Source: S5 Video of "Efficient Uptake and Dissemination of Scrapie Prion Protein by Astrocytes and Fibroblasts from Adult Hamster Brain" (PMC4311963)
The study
The authors culture neurons and non-neuronal cells from adult Syrian hamster brain, add purified, fluorescently labelled scrapie prion protein (PrPres, strain 263K), and use live confocal microscopy to follow how the different cell types handle it over several days.

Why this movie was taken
It belongs to the experiments asking which compartments hold the added PrPres. A living, unfixed cell from a non-neuronal culture (astrocytes and fibroblasts; which type this is is not stated) was incubated with PrPres carrying Alexa Fluor 647 for 2–3 days, then with Alexa Fluor 488 dextran for 16 h. Dextran is a fluid-phase endocytic marker; this long labelling is used to mark late endosomes and lysosomes. The caption gives no colours; by the paper's usual scheme PrPres is magenta and dextran presumably green, with white where both signals are equally strong. Single panel; 31 frames, printed clock 0 to 6 s, so about 0.2 s apart. Scale bar 10 µm.

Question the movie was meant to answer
How are the PrPres and dextran signals placed relative to each other in a living cell, and how does each behave over a few seconds?

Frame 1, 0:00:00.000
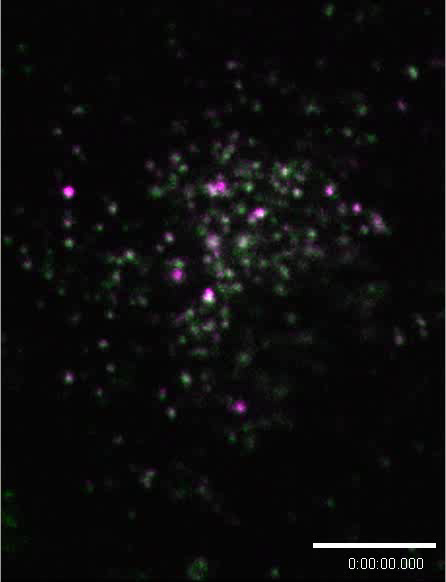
This non-neuronal brain cell has been taking up material from its medium and sending it along the endocytic pathway. Dextran enters with engulfed fluid and, after 16 h, should have collected largely in late endosomes and lysosomes, although any dextran still in the medium would also keep filling earlier endosomes. PrPres is an aggregated, protease-resistant form of prion protein, so after 2–3 days it may persist in compartments that digest most proteins. The movie probes whether the two cargoes share organelles, and whether those organelles move over seconds, as vesicles carried by microtubule motors do in other cells.

The cell already holds a large population of loaded vesicles, crowded centrally and sparser toward the periphery, an arrangement typical of lysosomes gathered near the nucleus, though no nuclear marker confirms this. Many puncta carry both labels, so much of the PrPres has probably reached dextran-accessible endolysosomes. The ratio varies: some puncta are mostly dextran, while roughly ten bright ones are dominated by PrPres, including an isolated one at the side of the cell. In one bright central punctum, PrPres sits at one end and both labels at the other, suggesting either a dense aggregate inside a dextran-filled organelle or two touching vesicles. A single frame cannot separate these.

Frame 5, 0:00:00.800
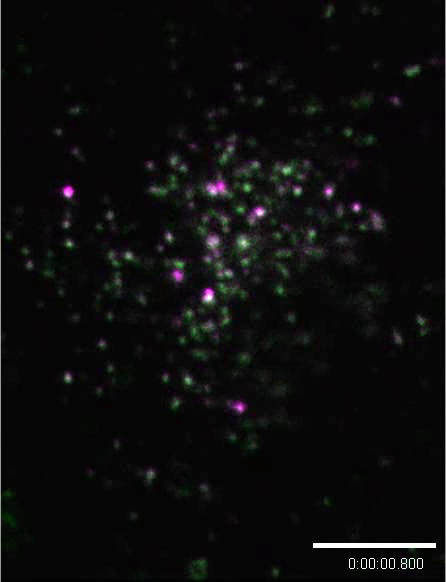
The cell is transporting some of its loaded vesicles while most of its bright PrPres-rich ones stay parked. Below the central cluster, two puncta carrying both labels advance step by step toward it, covering roughly 0.8 and 1.3 µm in 0.8 s. That speed, about 1–1.6 µm/s, and the steady direction fit motor transport better than diffusion. Dynein on microtubules is a likely driver, since it carries endolysosomes inward in other cells. A fainter PrPres-rich punctum near the upper periphery also glides about 0.6 µm, so PrPres cargo is not necessarily immobile.

The brightest PrPres deposits, including the isolated one at the side, barely shift; they may be held in larger or tethered organelles, though 0.8 s cannot rule out a pause. The central two-part punctum keeps its PrPres-only end and its mixed end in the same arrangement. Since it is nearly stationary, movement between channel exposures cannot explain the offset, but an aggregate within one organelle and two attached organelles both remain possible.

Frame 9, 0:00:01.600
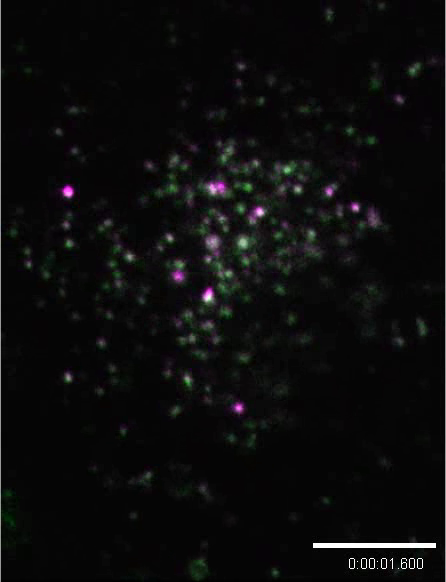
The cell's small cargo vesicles do not hold one course, while its brightest PrPres deposits stay where they were. Of the mixed pair that had been approaching the cluster, one gains only another 0.5 µm, then stops and slips back slightly; the other pauses for about 0.4 s and then retreats some 0.6 µm. Such pauses and reversals suit cargo carrying both dynein and kinesin; purified vesicles bearing both motors behave this way without added regulators (PMC10662051). The PrPres-rich punctum near the upper periphery also stalls and turns back by about 0.3 µm, while a dextran-rich structure near it travels about 1.5 µm outward.

Beside the upper central cluster, another dextran-rich structure stretches into a streak of roughly 2 µm, then resolves into puncta nearer the cluster. It could be a tubule being pulled out by motors, or neighbouring vesicles moving in line; these frames cannot decide.

The isolated PrPres deposit has now stayed put for 1.6 s, making tethering or crowding more plausible than a brief pause. The central two-part punctum tilts slightly but its ends remain together, so they are probably physically linked, within one organelle or two.

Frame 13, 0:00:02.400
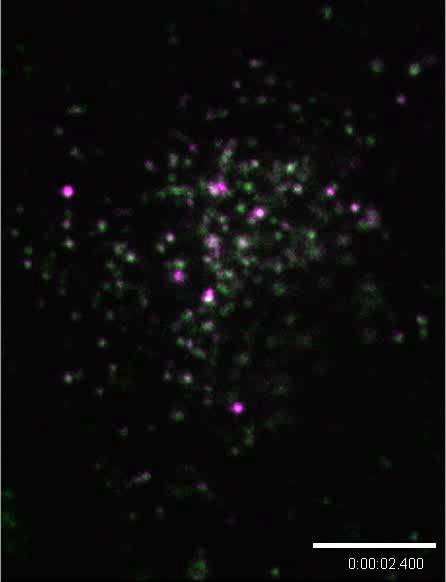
The cell is still carrying small loaded vesicles along its periphery, and not only inward. At the upper edge of the cell, a mixed punctum glides sideways about 1.1 µm in 0.8 s, fastest at the start. This again fits motor transport, but its path runs around the cluster, so kinesin or dynein could be pulling it, depending on how the local microtubule is oriented.

On the side of the cell opposite the isolated PrPres deposit, an elongated dextran-containing structure resolves into two puncta about 1 µm apart. It may have divided, or two neighbouring vesicles may have separated. The dextran-rich streak beside the upper cluster lengthens again to nearly 2 µm, which weakens the idea of a single one-way tubule pull but does not exclude a flexible tubule.

The bright PrPres deposits remain parked, now for 2.4 s, and the central two-part punctum rocks slightly without separating, which strengthens the case for a physical link.

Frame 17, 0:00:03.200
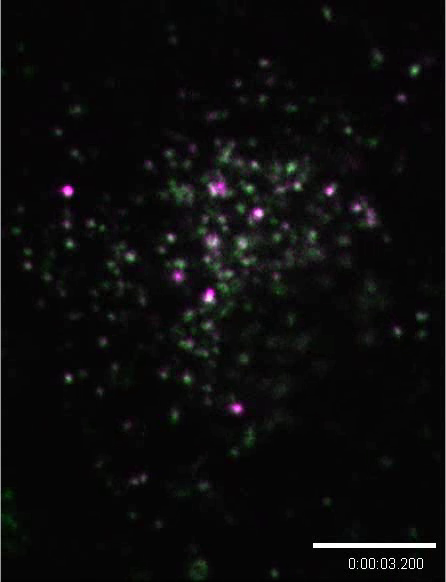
The cell now moves cargo vesicles outward as well as around and toward the cluster. On the side nearest the isolated PrPres deposit, a mixed punctum appears to travel about 0.9 µm away from the cluster in short steps. If microtubule plus ends point outward here, as in many cells, kinesin is the likely driver. The mixed punctum at the upper edge keeps gliding the same way, another 0.8 µm, so its track is persistent.

The two puncta that resolved opposite the isolated deposit spread from about 1 to 1.5 µm, so they now behave as separate organelles, though whether they came from one remains open. The dextran-rich streak gathers into a compact patch, as a retracting tubule or regrouping vesicles would.

Nearby on that side, one of the bright PrPres-dominated deposits, parked until now, begins to shift toward a larger mixed structure, which extends a lobe toward it. At 3.2 s the deposit dims slightly and a faint wisp carrying both labels appears between and just above the two; it could be budding from either or coming in from another depth. The other bright PrPres deposits and the central two-part punctum stay put.

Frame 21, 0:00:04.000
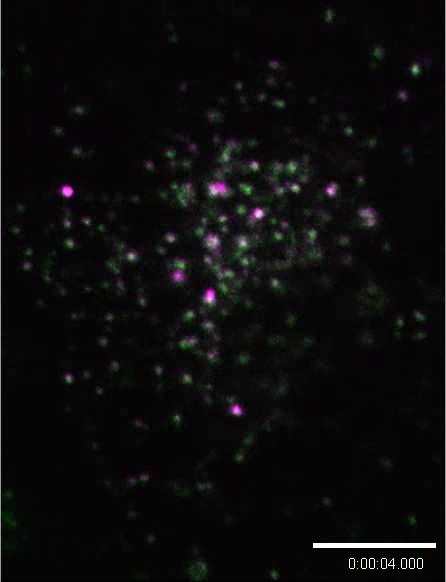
A PrPres deposit that had been parked leaves its place and meets another organelle, on the side of the cluster facing away from the isolated deposit. It lay about 1.4 µm from a larger mixed structure; over 0.8 s it moves about 0.8 µm and the pair ends as one compact, lobed patch. By 3.6 s its PrPres signal has fallen about 40% but its dextran barely a tenth, which focus drift alone explains poorly. The wisp beside them becomes a separate PrPres-rich vesicle running about 1.9 µm toward the upper periphery at over 2 µm/s. It may have budded off with some PrPres or merely passed by; video compression leaves the label balance of such a small mover uncertain. Late endosomes and lysosomes elsewhere exchange contents by kissing or full fusion (PMC5026700), but the lobes suggest docking or overlap at least as readily.

Near the upper edge, the cell runs traffic both ways: a PrPres-containing vesicle glides about 0.8 µm toward that same side while a dextran-rich one moves about 1 µm oppositely. Opposing motions this close together rule out whole-cell drift and fit motor transport along microtubules, by different motors or on oppositely oriented tracks.

The remaining bright PrPres deposits stay essentially parked, now for 4 s, and the central two-part punctum stays intact.

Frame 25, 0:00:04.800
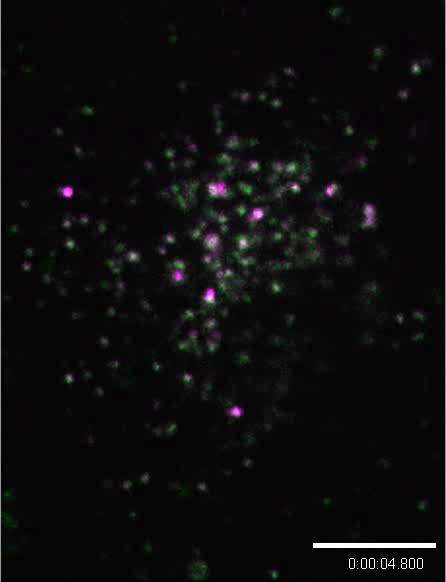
The cell keeps moving PrPres-rich cargo, and the organelles that met by 4.0 s do not round up into one. Their shared patch, at the side facing away from the isolated deposit, stretches into a two-lobed body about 2 µm long. That favours docking or overlap over completed fusion, although a single deformable endolysosome under motor pull remains possible.

The PrPres-rich vesicle that left their side by 3.4 s travels a further 1.4 µm toward the upper periphery, most of it in the first 0.4 s before it pauses. Its whole run so far, more than 3 µm, shows clearly that PrPres-rich cargo can move fast; it carries weaker dextran too, so the organelle is not closed to dextran. The PrPres-containing vesicle at the upper edge speeds up to about 1.7 µm/s, so it is probably still on its track.

Below the cluster, one of the two puncta that had approached it in the first 0.8 s, now dextran-rich, moves outward by about 0.9 µm, a reversal that fits cargo switching between opposite motors. The bright PrPres deposits that were still parked at 4.0 s and the central two-part punctum remain essentially so, now for 4.8 s.

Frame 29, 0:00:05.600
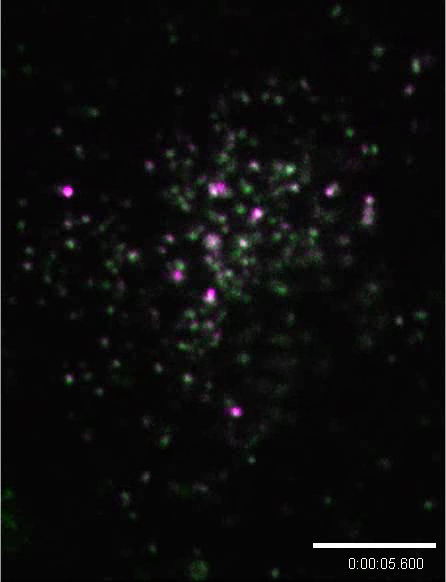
The two organelles that met by 4.0 s now seem to be pulling apart rather than merging. Their shared body, facing away from the isolated PrPres deposit, stretches to about 2.5 µm, and by the end a compact PrPres-rich punctum stands out at its upper tip while both labels remain in the rest. That strengthens the case for reversible docking or overlap with little mixing, although a PrPres-rich domain being drawn out of one endolysosome would look similar. Whether a link remains between them is below what the image resolves.

Just above, the PrPres-rich vesicle that had sprinted gains only about 1 µm and slows beside a dextran-rich neighbour, as a motor run ending or meeting an obstacle would. The PrPres-containing vesicle at the upper edge keeps its direction at about 2 µm/s overall, also slowing last, which extends its persistent track. The dextran-rich punctum below the cluster continues outward by another 1.2 µm.

The other compact PrPres deposits and the central two-part punctum stay put through 5.6 s. Bright puncta with balanced labels or more dextran hardly move either, so immobility seems to go with a bright, perhaps bulky, load rather than with PrPres alone.

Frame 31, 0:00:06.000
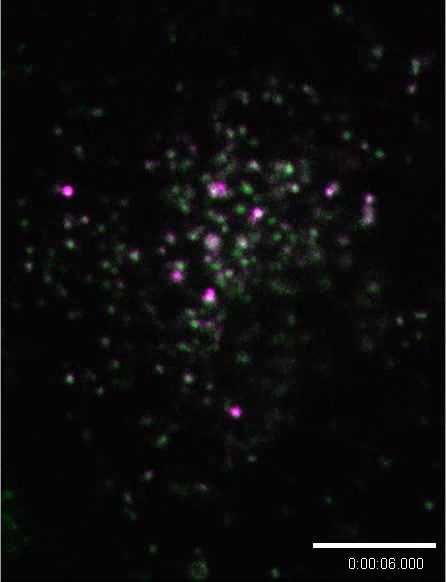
By the last frame, the two organelles that met by 4.0 s have not clearly parted, but they have not merged either. The PrPres-rich tip creeps only 0.1–0.2 µm farther and PrPres signal between it and the mixed body stays at a little under half the tip's level. The pulling apart has slowed; two separate organelles lying close, a docked pair or one stretched endolysosome all remain possible.

Just above, the dextran-rich neighbour moves about 0.6 µm away from the former sprinter, which gains about 0.3 µm. The two behave as separate organelles that passed close together. The PrPres-containing vesicle at the upper edge gains another 0.4 µm at an even pace, slower than before, consistent with a motor run winding down.

Apart from the deposit that joined its neighbour and a slow creep of the lowest one, the brightest PrPres deposits and the central two-part punctum have stayed put for all 6 s. Much PrPres shares dextran-reached organelles, some of them mobile, while its densest deposits are mostly held, perhaps tethered, crowded or too bulky to haul, though evidently not all permanently. Six seconds cannot show whether they later move or are digested.

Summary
This non-neuronal brain cell stores engulfed PrPres and dextran in many vesicles, crowded centrally and sparser toward the periphery, and keeps some of them moving. Dextran after 16 h should mostly report late endosomes and lysosomes. From 0 s most vesicles carry both cargoes, while roughly ten bright deposits are dominated by PrPres.

Small vesicles run, pause and reverse. Two mixed puncta approach the cluster by 0.8 s; one retreats by 1.6 s and runs outward after 4.0 s. One PrPres-containing vesicle near the upper edge follows a curved path of about 7 µm over 6 s, reaching roughly 2 µm/s. Neighbours moving oppositely by 4.0 s rule out whole-cell drift. Dynein and kinesin on microtubules are the likely drivers, though neither is labelled.

One bright PrPres deposit, parked for 3 s, then meets a mixed organelle by 4.0 s; the pair stretches by 4.8–5.6 s and has not clearly parted at 6.0 s. A PrPres-rich vesicle appears beside them at 3.2 s and runs about 4–5 µm outward. The other bright deposits stay parked, although the lowest creeps about 0.5 µm by 4.8 s.

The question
The movie answers both parts, placement only partly. PrPres and dextran overlap extensively but unequally: about three-quarters of puncta carry both at similar displayed strength, others are mostly dextran, and the brightest deposits are mostly PrPres, with the same pattern from 0 to 6.0 s. These balances depend on how each channel was scaled. The overlap far exceeds chance, and mixed vesicles keep both labels while moving (0–0.8 s and the upper-edge run to 6.0 s). PrPres has therefore probably reached dextran-accessible endolysosomes.

Motion over seconds is clearer: small, dim vesicles of every composition can move, while bright puncta scarcely do, whether PrPres-dominated or not. Organelle identity, location inside the cell and digestion are not established.

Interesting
1. Several dense PrPres deposits keep a dextran-bearing partner at one side, clearest in the central two-part punctum (0–6.0 s), where the labels are offset by about 0.25 µm. The offsets point different ways in different deposits, so channel misalignment alone cannot explain them. This could be an aggregate excluding dextran within one lysosome, or two tethered organelles. Test with LAMP1 labelling and super-resolution or correlative electron microscopy.

2. Dense PrPres deposits are far less mobile than dim vesicles, but equally bright mixed or dextran-rich puncta are just as still. Load or size may therefore matter more than PrPres itself; tethering, or for the isolated deposit a place outside the cell, is also possible. I am confident of the difference over 6 s, not its cause. Test with antibody against PrP on unpermeabilised cells, a membrane dye, and tracking for minutes with and without nocodazole.

3. As the deposit leaves its place at 3.2–3.6 s, it loses about 40% of its PrPres signal but little dextran, while the PrPres-rich vesicle departs nearby. The cell might be splitting or passing on PrPres, or an aggregate may have tilted out of focus; my confidence is low. At 6.0 s the pair still shows a PrPres-rich tip and a mixed body. Test with fast three-dimensional imaging and two dextrans loaded sequentially to watch for mixing.

